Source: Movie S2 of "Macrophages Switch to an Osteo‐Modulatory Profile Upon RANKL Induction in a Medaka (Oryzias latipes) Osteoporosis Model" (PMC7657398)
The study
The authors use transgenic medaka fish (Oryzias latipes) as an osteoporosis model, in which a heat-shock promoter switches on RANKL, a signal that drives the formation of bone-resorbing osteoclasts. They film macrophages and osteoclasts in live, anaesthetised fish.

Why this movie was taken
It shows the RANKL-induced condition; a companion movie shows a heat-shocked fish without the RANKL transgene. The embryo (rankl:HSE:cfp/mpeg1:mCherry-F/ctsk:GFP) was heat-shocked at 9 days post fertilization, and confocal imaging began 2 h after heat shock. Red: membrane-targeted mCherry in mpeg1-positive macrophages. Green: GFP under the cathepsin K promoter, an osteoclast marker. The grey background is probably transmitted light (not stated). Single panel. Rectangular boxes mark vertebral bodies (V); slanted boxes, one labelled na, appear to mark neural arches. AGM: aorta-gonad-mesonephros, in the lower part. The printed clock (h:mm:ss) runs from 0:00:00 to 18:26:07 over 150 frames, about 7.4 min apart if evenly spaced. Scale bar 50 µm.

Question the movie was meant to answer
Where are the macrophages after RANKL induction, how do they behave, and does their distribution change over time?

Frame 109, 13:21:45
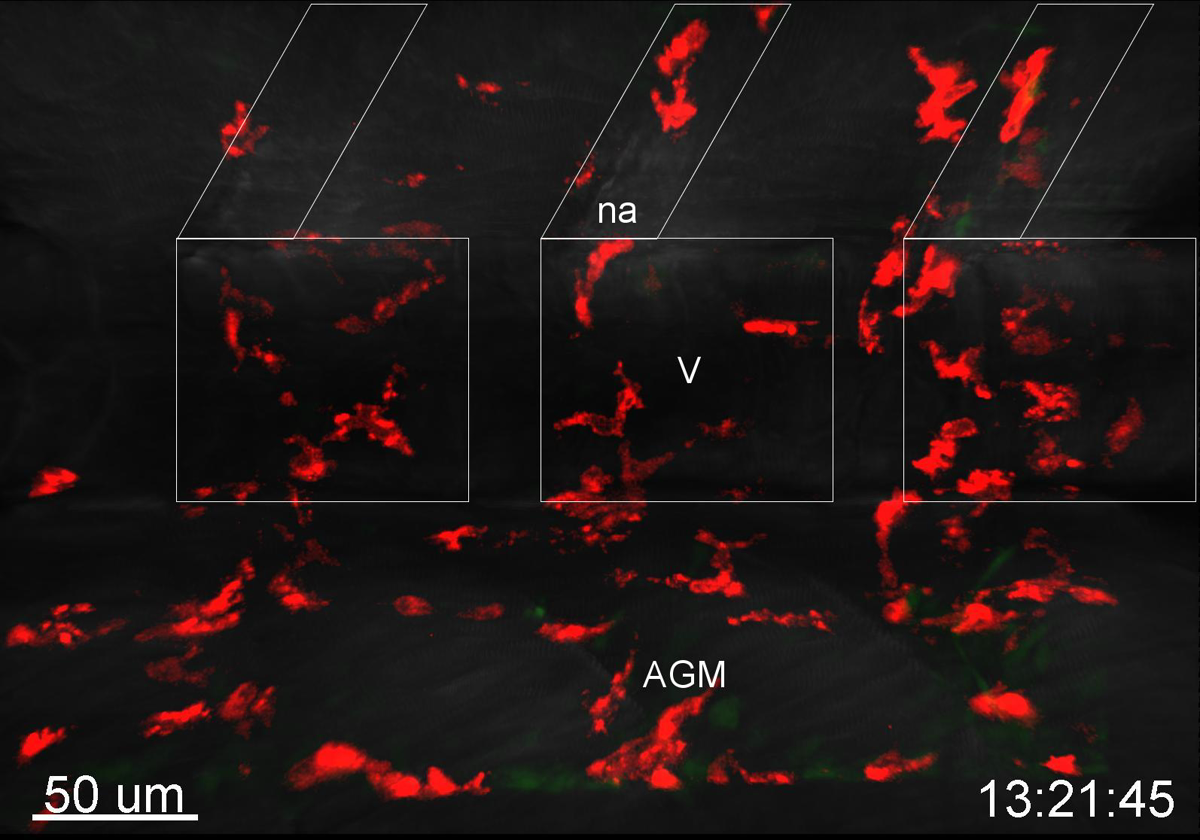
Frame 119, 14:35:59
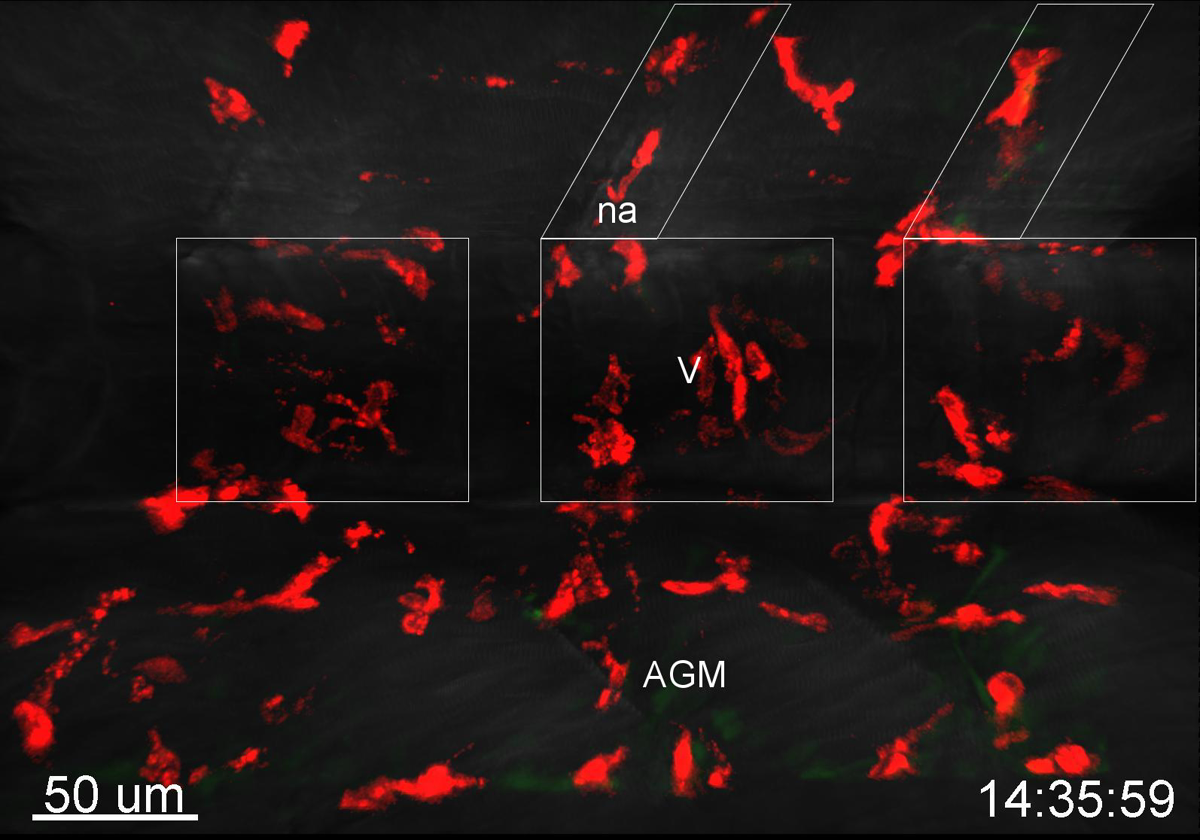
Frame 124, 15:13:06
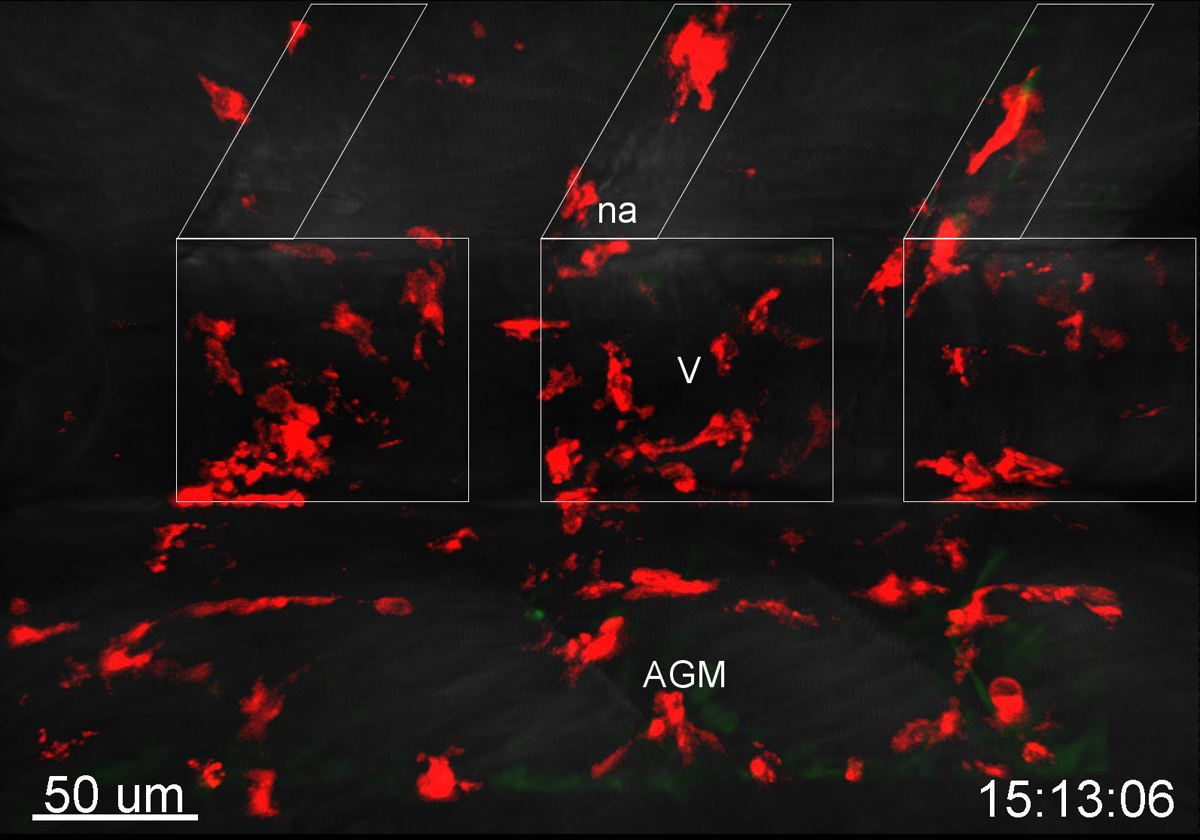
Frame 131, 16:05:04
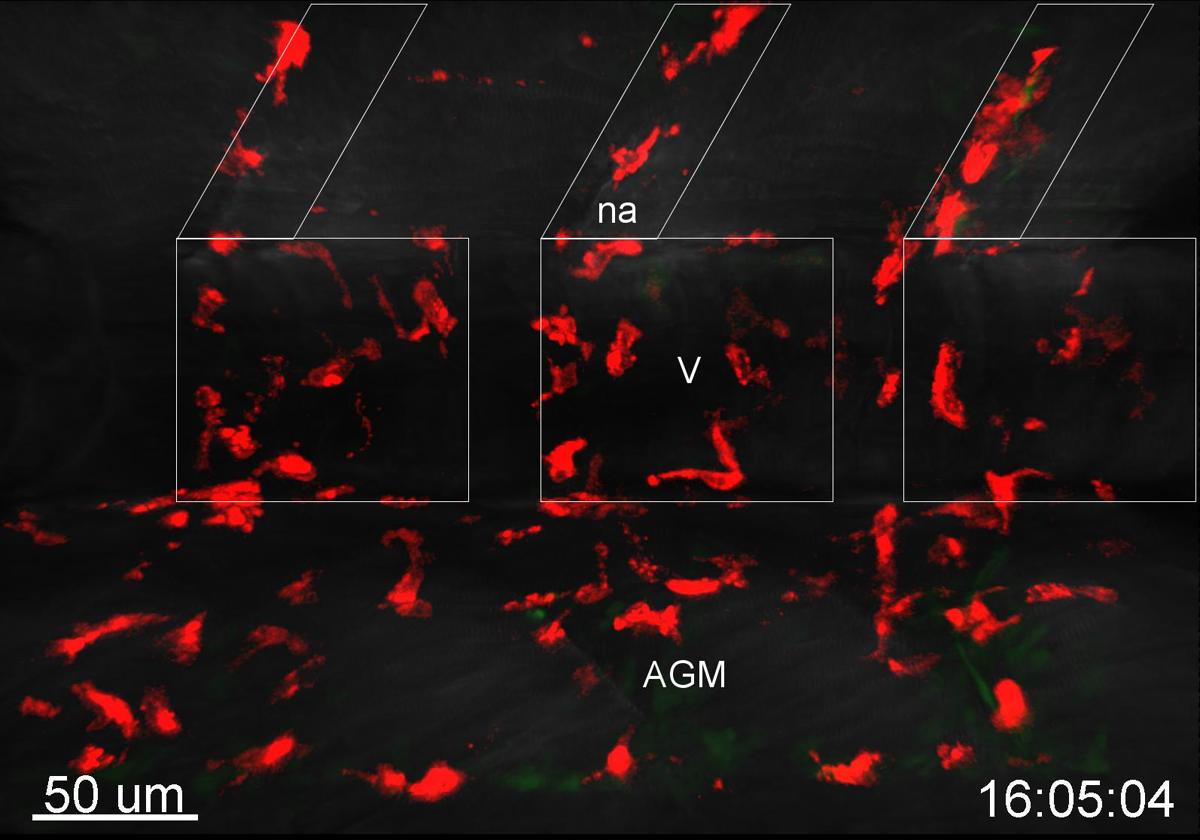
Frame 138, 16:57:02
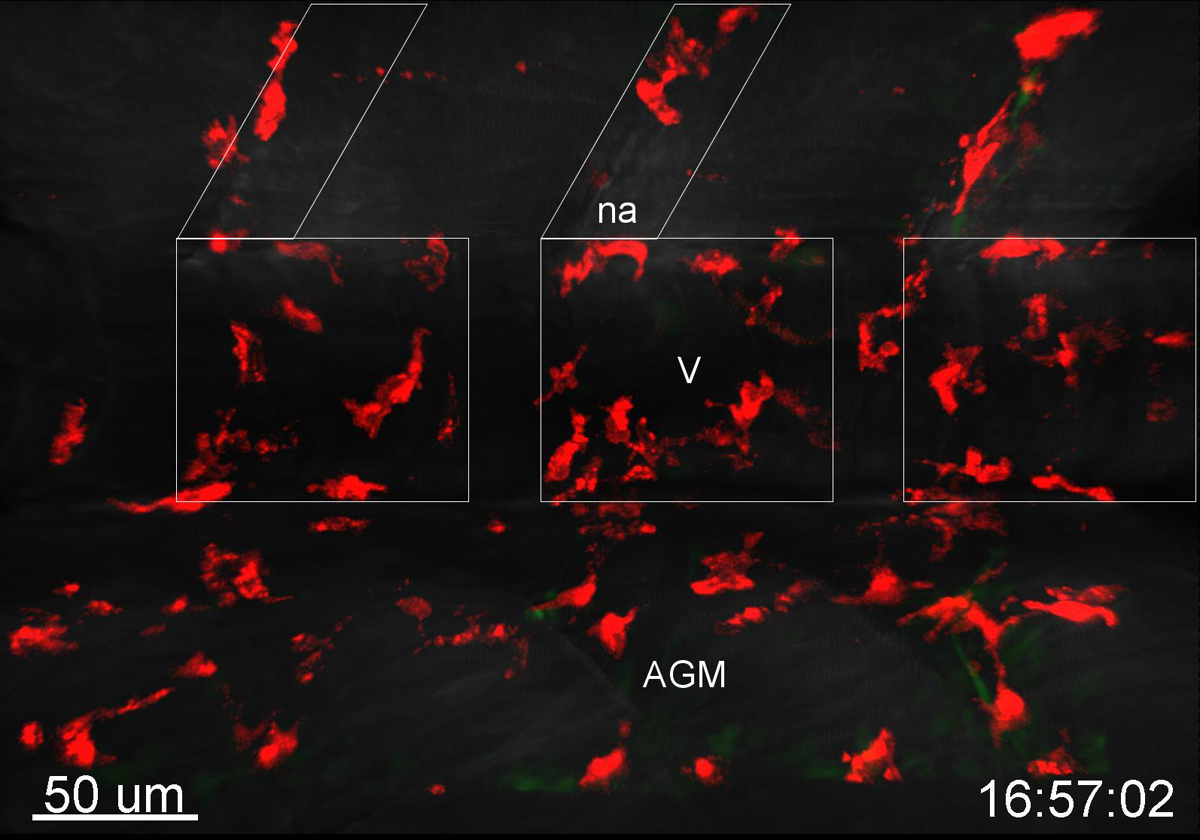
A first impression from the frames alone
A few dim double-marked cells may be caught at the start of osteoclast conversion. Seen: faint cathepsin K reporter signal builds from about 13 h in dimly mCherry-marked, slow cells. The notes record one shifting about 10 µm with its mCherry puncta and then losing most mCherry, and another keeping both markers. Bright mobile macrophages show no clear reporter. Known: RANKL can drive this lineage to osteoclasts. Inference: conversion may involve slowing and mpeg1 decline together with reporter onset. Engulfed material, CFP spillover and overlap remain alternatives.

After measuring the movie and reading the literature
Early osteoclast marker, clear in one macrophage-lineage cell
Faint green osteoclast-marker signal appears in eight small patches on two vertebrae from about 13 hours after the bone-loss signal is switched on, but only one elongated cell clearly carried the macrophage marker before and during the change, a change the paper already reports.

The question was whether a few faint double-marked cells on the middle vertebra are macrophages caught turning into osteoclasts, slowing down and losing their macrophage marker.

Tests that could not be run come first: no spectral separation, no depth information, no green channel in the no-RANKL movie, and no matched speed before onset. The predicted macrophage-marker decline was tested and not found: of two cells followed, one lost red in a single frame and one kept it.

The green signal itself is real. Patches sit at zero until about frame 85 and then rise; sustained onset in three timed cells is at frames 92, 95 and 107, about 13-15 hours after heat shock. Bright macrophages show no matching gain, and overall red brightness is level. A census of the three vertebral boxes gives nine late green patches, eight of them new. Only one, cell B, is clearly double-marked; a weaker patch beside it may be the same cell. Two are confounded by red neighbours and four are mostly red-free. Of 24 persistent red profiles, only B carries clear green.

B is the good case: a dim red, nearly still profile from about frame 80 that gains green over the same outline and keeps both markers. Cell A does shift about 10 µm, but its off-centre red stays behind, with no fading beforehand, while green drops by a third; a depth change or a neighbour's process fits at least as well as lower mpeg1 activity. Cell C has little red. The origin of A and C is therefore open. Green autofluorescent pigment cells reported in this model, and other red-poor green structures in this field, some also brightening, are live alternatives for them.

Other movies support the general conversion. In S3, four of four measured cells lose red, and three of them brighten in green, although bleaching may contribute. S4 and S5 contain double-marked cells. In S6, with macrophages depleted, the column is nearly free of green by eye, in line with Fig 3, which argues against CFP spillover.

The paper already makes the main claim: differentiation from around 18 hours (Fig 2), reduced motility as ctsk:GFP starts (Fig S1B), and mpeg1 macrophages as the only source. What remains is a slightly earlier detectable onset in one fish, and one cell in which both markers coexist for at least five hours. That is ordinary for this system. Raw z-stacks and single-cell tracing past 30 hours would settle the order of events.

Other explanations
1. Separate overlapping cells: ~15% for B, ~35% for A and C. For: A's red is off-centre, is lost in one frame, and returns on contact; 4 of 8 new patches are mostly red-free. Against for B: 92% vs 5% ring, stable outline.
2. Depth or position change explains A's red loss: ~40%; green fell by a third in the same frame.
3. Autofluorescence or another ctsk-positive cell: ~5% for B, ~20% for A and C. For: PMC4770141 reports green autofluorescent pigment cells in this fish model without Rankl induction; one patch here was green early and red-free, and other mostly red-poor green structures, including a third-arch spindle present from f1, brighten in the same movie. Against: new, rising, on bone.
4. CFP spillover: ~5%. Against: late, local onset, and near-absence of green on the column in S6, judged by eye.
5. Engulfed green debris: ~5%; cell-shaped signal, and the paper's first osteoclast deaths are from 35 h.
6. Red bleed-through or gain drift: ~2%. Bleaching in S3 is not excluded: red-only area falls fourfold (16,283 to 4,006 px) though thresholded intensity falls only 102 to 96.

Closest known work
Nearest: PMC7657398 (source, opened): same conversion, motility drop and macrophage dependence; gives ~18 hphs. Left as new: only a somewhat earlier detectable onset (three cells timed, one clearly double-marked, one fish) and an unproven order of marker gain before loss. PMC4770141 (opened, passages): same RANKL medaka with nuclear ctsk GFP at 11 dpf; no ctsk osteoclasts in the trunk without Rankl, but autofluorescent pigment cells; bisphosphonate study, no macrophage marker in the passages read. Listings only, not opened: PMC8911226 (medaka Mmp13b), PMC9326176 (non-osteoclast Ctsk cells), PMC8004647 (zebrafish mafbb osteoclasts).

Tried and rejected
Red bleed-through and gain drift rejected by flat controls. The raw green channel was unusable because of grey background and compression. Whole-image green areas in S5/S6 were dominated by dorsal tissue and not used as counts. 'A moves with its puncta, then fades' rejected. My own first reading that A and C were probably (65-70%) converting macrophages was lowered after the census. Literature searches found no single-cell account of mpeg1 reporter loss in fish osteoclasts.

